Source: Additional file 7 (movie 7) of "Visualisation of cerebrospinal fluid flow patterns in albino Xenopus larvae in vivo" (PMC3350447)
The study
The authors inject small polystyrene beads into the brain ventricles of living, anaesthetised albino Xenopus laevis larvae, whose skin and brain are translucent, and film the beads to study movement of the cerebrospinal fluid (CSF).

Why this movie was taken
It is one of a set covering different brain ventricles and depths. It is focused on the ventral region of the cerebral aqueduct, the passage connecting the third and fourth ventricles, in a stage 48 larva; a companion movie covers the dorsal region. The view is from the dorsal side, in transmitted or reflected light without fluorescence. BSA-coated beads, injected into the fourth ventricle, are passive tracers of the fluid; the small dark bluish dots are probably the blue 5.8 µm beads, but the caption does not give the bead type. No genetic manipulation is described. Single panel; no clock or scale bar is printed. Frame interval and playback speed are not stated, and the orientation of the frame is not labelled.

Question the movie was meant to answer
Do beads in the ventral region of the aqueduct move, and if so, in what direction and how uniformly?

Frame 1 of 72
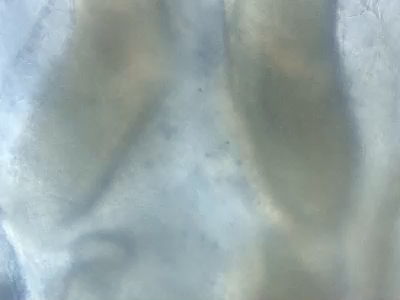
The fluid-filled passage between the third and fourth ventricles is open in this living larva, and its cerebrospinal fluid already carries tracer beads. The two thick, denser masses on either side are probably the halves of the midbrain. Between them, the paler lumen is a narrow channel at one end and fans out at the other. The companion dorsal movie has the same framing, apparently of the same larva, and there the flow described as anterior runs into the narrow neck. The neck therefore faces the third ventricle and the wide end faces the fourth.

Choroid plexus secretes much of the CSF, and ependymal cilia push fluid along ventricle walls. The heartbeat adds pulsation in many vertebrates, but in Xenopus tadpoles CSF circulation survived removal of the heart and stopped when cilia were paralysed [PMC7731788]. The cilia are far too small to see here, so the beads must report the fluid's motion.

A few small dark dots, probably beads, lie in the lumen where it begins to widen, several of them near one wall. Some are crisp and others blurred, so they occupy different depths. Because the beads were injected into the fourth ventricle, their presence here shows that the spaces connect, though injection pressure could have carried them in. One frame cannot show flow; the test is whether beads at this ventral level travel in a shared direction, diverge, or merely jitter.

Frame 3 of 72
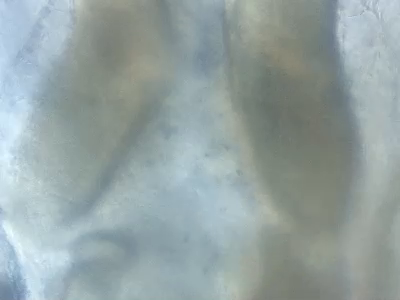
The CSF beside one wall of the aqueduct seems to be drifting toward its wider end. Two probable beads there shift that way in successive steps of unequal size, the one closer to the wall going about twice as far (roughly two bead widths against one). The midbrain walls and several dark patches in the lumen hold their places, so the larva itself has not moved; those patches are probably fixed tissue or stuck beads.

Brownian motion is an unlikely cause, because it barely displaces beads several micrometres wide over short times. Ependymal cilia beating along that wall could drive the drift, but three frames cannot exclude one phase of a heartbeat-driven oscillation.

The crisp bead in the narrow neck fades and is lost. It may have changed depth by sinking or being carried, though image softening could also hide it, so it gives no flow direction. Whether the fluid elsewhere in the lumen shares this drift remains open.

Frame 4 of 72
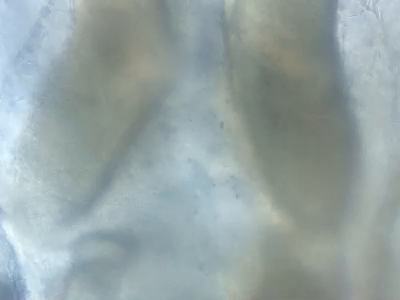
The CSF in the ventral aqueduct is still carrying beads, but this step adds little to the flow reading. The midbrain walls hold their place while the pattern of dark specks in the lumen rearranges. Near the wall with the earlier drift, a crisp, elongated speck lies a short way toward the wide end from where a fainter one sat, and two more now lie farther along. These positions fit continued drift toward the wide end, but I cannot match the beads one to one. The opening frames are softened by compression, so beads can seem to appear or vanish without moving, and no speed can be drawn from the change. The elongated speck may be one bead smeared along its path or two in line.

I earlier took several lumen patches as fixed. Some have now faded or vanished, which could mean beads moved or changed depth, or only that faint ones are being lost in the softened image. Toward the opposite wall, no bead gives a clear direction, so whether the flow is uniform across the lumen remains open.

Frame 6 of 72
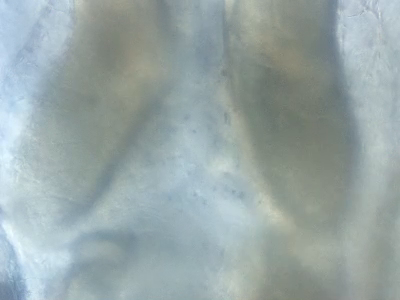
The CSF along the same wall still seems to move toward the wide end, but not at one speed. In the narrow neck, a probable bead comes into view against the wall and then sits about one to two bead widths closer to the wide end. A second, just beyond the neck, may follow the same course. The crisp, elongated speck seen earlier is no longer in its place, and the similar one now nearer the wall is probably a different bead.

Farther along, where the lumen broadens, a short row of beads shifts little and then almost holds its pattern. Flow should slow as a channel widens, and beads away from cilia-driven fluid may lag, but loose attachment to the ventricle surface is equally possible. The beads show no clear reversal, which weakly favours steady drift over pulsation. In mid-lumen, I cannot match specks reliably enough to give a direction.

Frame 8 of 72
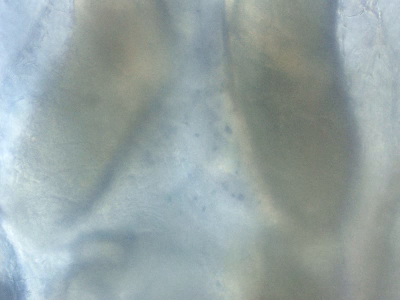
The CSF along the wall that showed drift earlier keeps moving toward the wide end, now at a fairly even rate. A dark bead beside that wall just past the neck advances about one bead width in each of two steps, and the bead higher in the neck appears to keep pace before fading. Similar successive steps again favour steady drift, though eight frames cannot exclude a slow oscillation.

Mid-lumen fluid probably shares this direction but moves more slowly. One bead there and two nearer the wide end can now be matched tentatively, each shifting about one bead width or less over the whole interval. Pressure alone should push fluid fastest in mid-channel and slowest at the wall, so this pattern fits propulsion by ependymal cilia better, unless the beads lie at different depths.

The short row where the lumen broadens barely moves, so slack fluid or loose attachment both remain possible. No bead near the opposite wall can be followed.

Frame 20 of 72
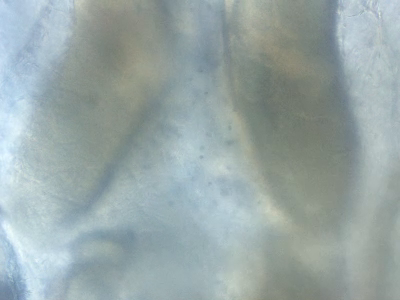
CSF in the ventral aqueduct is flowing steadily from the narrow neck toward the wide end, in mid-lumen as well as along the wall. Two mid-lumen beads can now be followed reliably. Over the last several frames each advances three to four bead widths in small, nearly equal steps, on roughly parallel paths and without reversal. This supports sustained flow over one phase of an oscillation, although a small heartbeat pulsation could still ride on it.

A bead cluster beside the wall moves about one bead width per frame, roughly twice the mid-lumen rate. That fits ependymal cilia driving the fluid along this wall, unless depth differs. On the other side of midline, where the lumen is wide, a bead creeps the same way by less than one bead width over the whole interval, so the current there is far weaker. New beads in the neck show that tracer keeps arriving from the narrow end.

The short row where the lumen broadens has given way to a blurred patch. Slow transport or sinking out of focus now seems likelier than the firm attachment I considered.

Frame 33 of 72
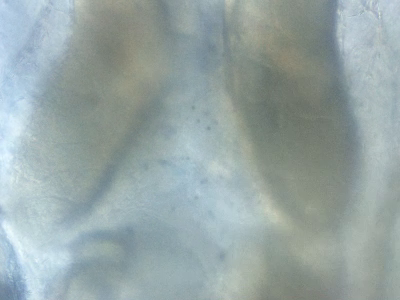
The CSF in the plane of focus keeps flowing from the neck toward the wide end. One mid-lumen bead followed earlier is still in view and has moved about five bead widths farther. New crisp ones occupy the region just beyond the neck, and two of these advance about half a bead width per frame with nearly the same spacing. With the midbrain walls unmoved, a sustained current explains this better than a passing pulse.

Faint, blurred beads in the neck drift the opposite way, toward the third ventricle, by a few bead widths. They are out of focus, so they probably ride a second layer at another depth. The companion dorsal movie shows flow in that direction, which makes a more dorsal layer the likely one.

The flow does not simply slow as the lumen broadens. A small clump along the first wall travels about one bead width per frame and runs faster still as it leaves the broad part. Toward the opposite wall, one bead creeps the same way by only about one width, while a new blurred group appears at that side and starts moving toward midline. Ependymal cilia remain the likely driver, but that is inferred.

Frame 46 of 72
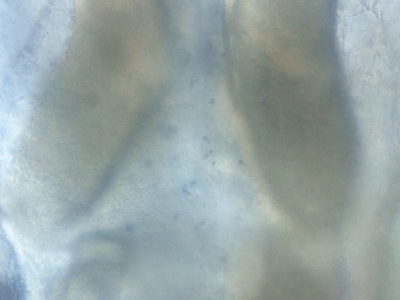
The CSF in the plane of focus still carries beads from the neck toward the wide end. Two beads leaving the neck move nearly one bead width per frame, and the loose group just beyond it about half a width. Fresh beads emerging from the neck show that the supply continues. Out-of-focus beads in the neck go on drifting the other way, toward the third ventricle, so two opposed streams share this channel at different depths.

Fluid also joins the main stream from the side. The blurred group that appeared toward the opposite wall swept obliquely to midline at about half a bead width per frame, then turned along the current as a ragged cluster, probably clumped beads. The streamlines therefore converge, which suggests that side feeds the outflow rather than being entirely slack. A bead behind it still creeps toward the wide end, and some blurred patches near that wall stay fixed, probably as attached material or tissue.

My suggestion that fluid beside the first wall runs fastest now looks too general: one bead close to it moves more slowly than the mid-lumen group. It may lie near the surface, at another depth, or brush the wall. Ependymal cilia remain a plausible driver.

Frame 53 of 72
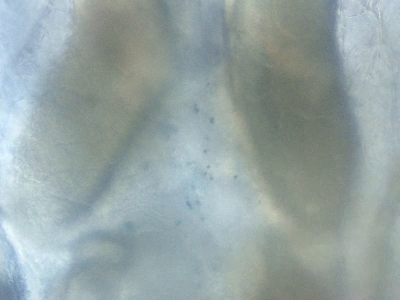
The CSF keeps flowing toward the wide end in the plane of focus, at speeds that differ across the lumen. The two beads leaving the neck advance about four to five bead widths over seven frames, and the loose group beyond them about three. A speck farther out, on the opposite side of midline, covers only about one. Slowing is expected where the same flow fills a wider lumen. But beads leaving the broad part along the first wall earlier ran fast, so the weak current toward the opposite side is probably as important.

The bead I described as creeping beside the wall starts slowly, then nearly matches the mid-lumen group as it moves inward and the wall diverges from its path. It has therefore probably left slower fluid near the surface or brief contact with it. This weakens the idea that cilia make the wall layer fastest at this level, without ruling out ciliary driving elsewhere.

A faint new bead appears at the neck, while a blurred one in the neck still drifts toward the third ventricle. The ragged cluster changes outline as it travels, suggesting a loose clump turning or separating. Most patches toward the opposite wall stay fixed, but a dark spot at its far lateral corner, probably a bead, is creeping slowly toward the neck.

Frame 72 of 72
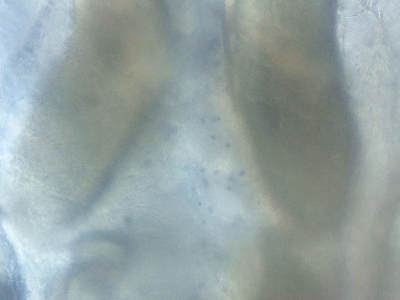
The CSF is still flowing from the neck toward the wide end, and the tracer population has turned over again: the ragged cluster has gone and a fresh group fills the lumen beyond the neck. The group spreads between mid-lumen and the wall where drift first appeared. In the latest frames, beads near that wall advance about half a bead width per frame or less, while a bead pair nearer mid-lumen slows to about one width over several frames. Another bead left the neck quickly, then almost stopped just beyond it. With opposed streams at different depths, such beads may have drifted into the slow layer between them, though that is a guess. The speed profile does not identify the driver here.

Across the movie, crisp beads at this ventral level show net transport toward the fourth ventricle with uneven speed, and any cardiac pulsation is too small to reverse it visibly. A blurred bead in the neck completes a long drift toward the third ventricle and then slows, so the return stream lies at another depth. Toward the opposite wall, the current is weak: one bead still creeps toward the wide end, and the dark spot at the far lateral corner has moved a few bead widths toward the neck since early in the movie.

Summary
Cerebrospinal fluid (CSF) fills the ventral aqueduct between two tissue masses, probably the midbrain halves, and carries crisp beads from the narrow neck toward the wide end throughout the movie. The companion dorsal movie has the same framing, apparently of the same larva, and its flow, described as anterior, runs into the neck. The ventral flow is therefore posterior, toward the fourth ventricle. Drift appears beside one wall in frames 3–8, although image softening makes the earliest matches tentative. By frame 20, mid-lumen beads follow roughly parallel paths at about half a bead width per frame, against about one width beside that wall and much less toward the opposite wall. New beads keep arriving from the neck. A ragged cluster first seen toward the opposite side around frame 30 sweeps to midline and joins the current. Faint, out-of-focus beads in the neck drift the other way, toward the third ventricle, so two opposed streams probably lie at different depths. The walls stay in place, so the beads report fluid movement. In Xenopus tadpoles, ependymal cilia drive such flow independently of the heart [PMC7731788]; this movie does not itself identify the driver.

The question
Yes, ventral beads move, with one main direction, posterior, but uneven speed. Frames 8–20 and 46–53 give the best evidence of net travel without visible reversal of the crisp beads. Speed is highest beside one wall early on and where beads leave the broad part along that side, and lowest toward the opposite wall, where one bead moves only about one bead width in seven frames. Late in the movie, mid-lumen beads just beyond the neck slow and one nearly stops. Without frame interval or scale, I cannot give a true speed.

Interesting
1. The aqueduct appears to carry two-way traffic. Beads injected into the fourth ventricle arrive ventrally from the third-ventricle end, and the dorsal companion movie shows the forward leg. In stage 49 X. tropicalis, flow through the aqueducts is likewise rostral dorsally and caudal ventrally [PMC7731788]. I am confident of the two directions; that the blurred counter-moving beads belong to the dorsal layer is an inference. Scanning depth in one recording would locate the boundary.

2. Some beads slow or almost stop just beyond the neck (frames 56–72) while neighbours keep moving. They may have entered the slow layer between the streams, or be brushing a surface. Depth-resolved tracking would separate these, and impairing cilia would test whether both streams fail together.

3. The flow is lopsided: fast along one wall, slow toward the other, with beads from the slow side converging on midline. A dark spot, probably a bead, at the far lateral corner creeps toward the neck, which could mark a weak eddy. Unequal ciliation, unequal bead depth or a tilted larva could each explain the asymmetry. Repeating this in several larvae, with cilia imaging, would show whether it is a real left–right difference.

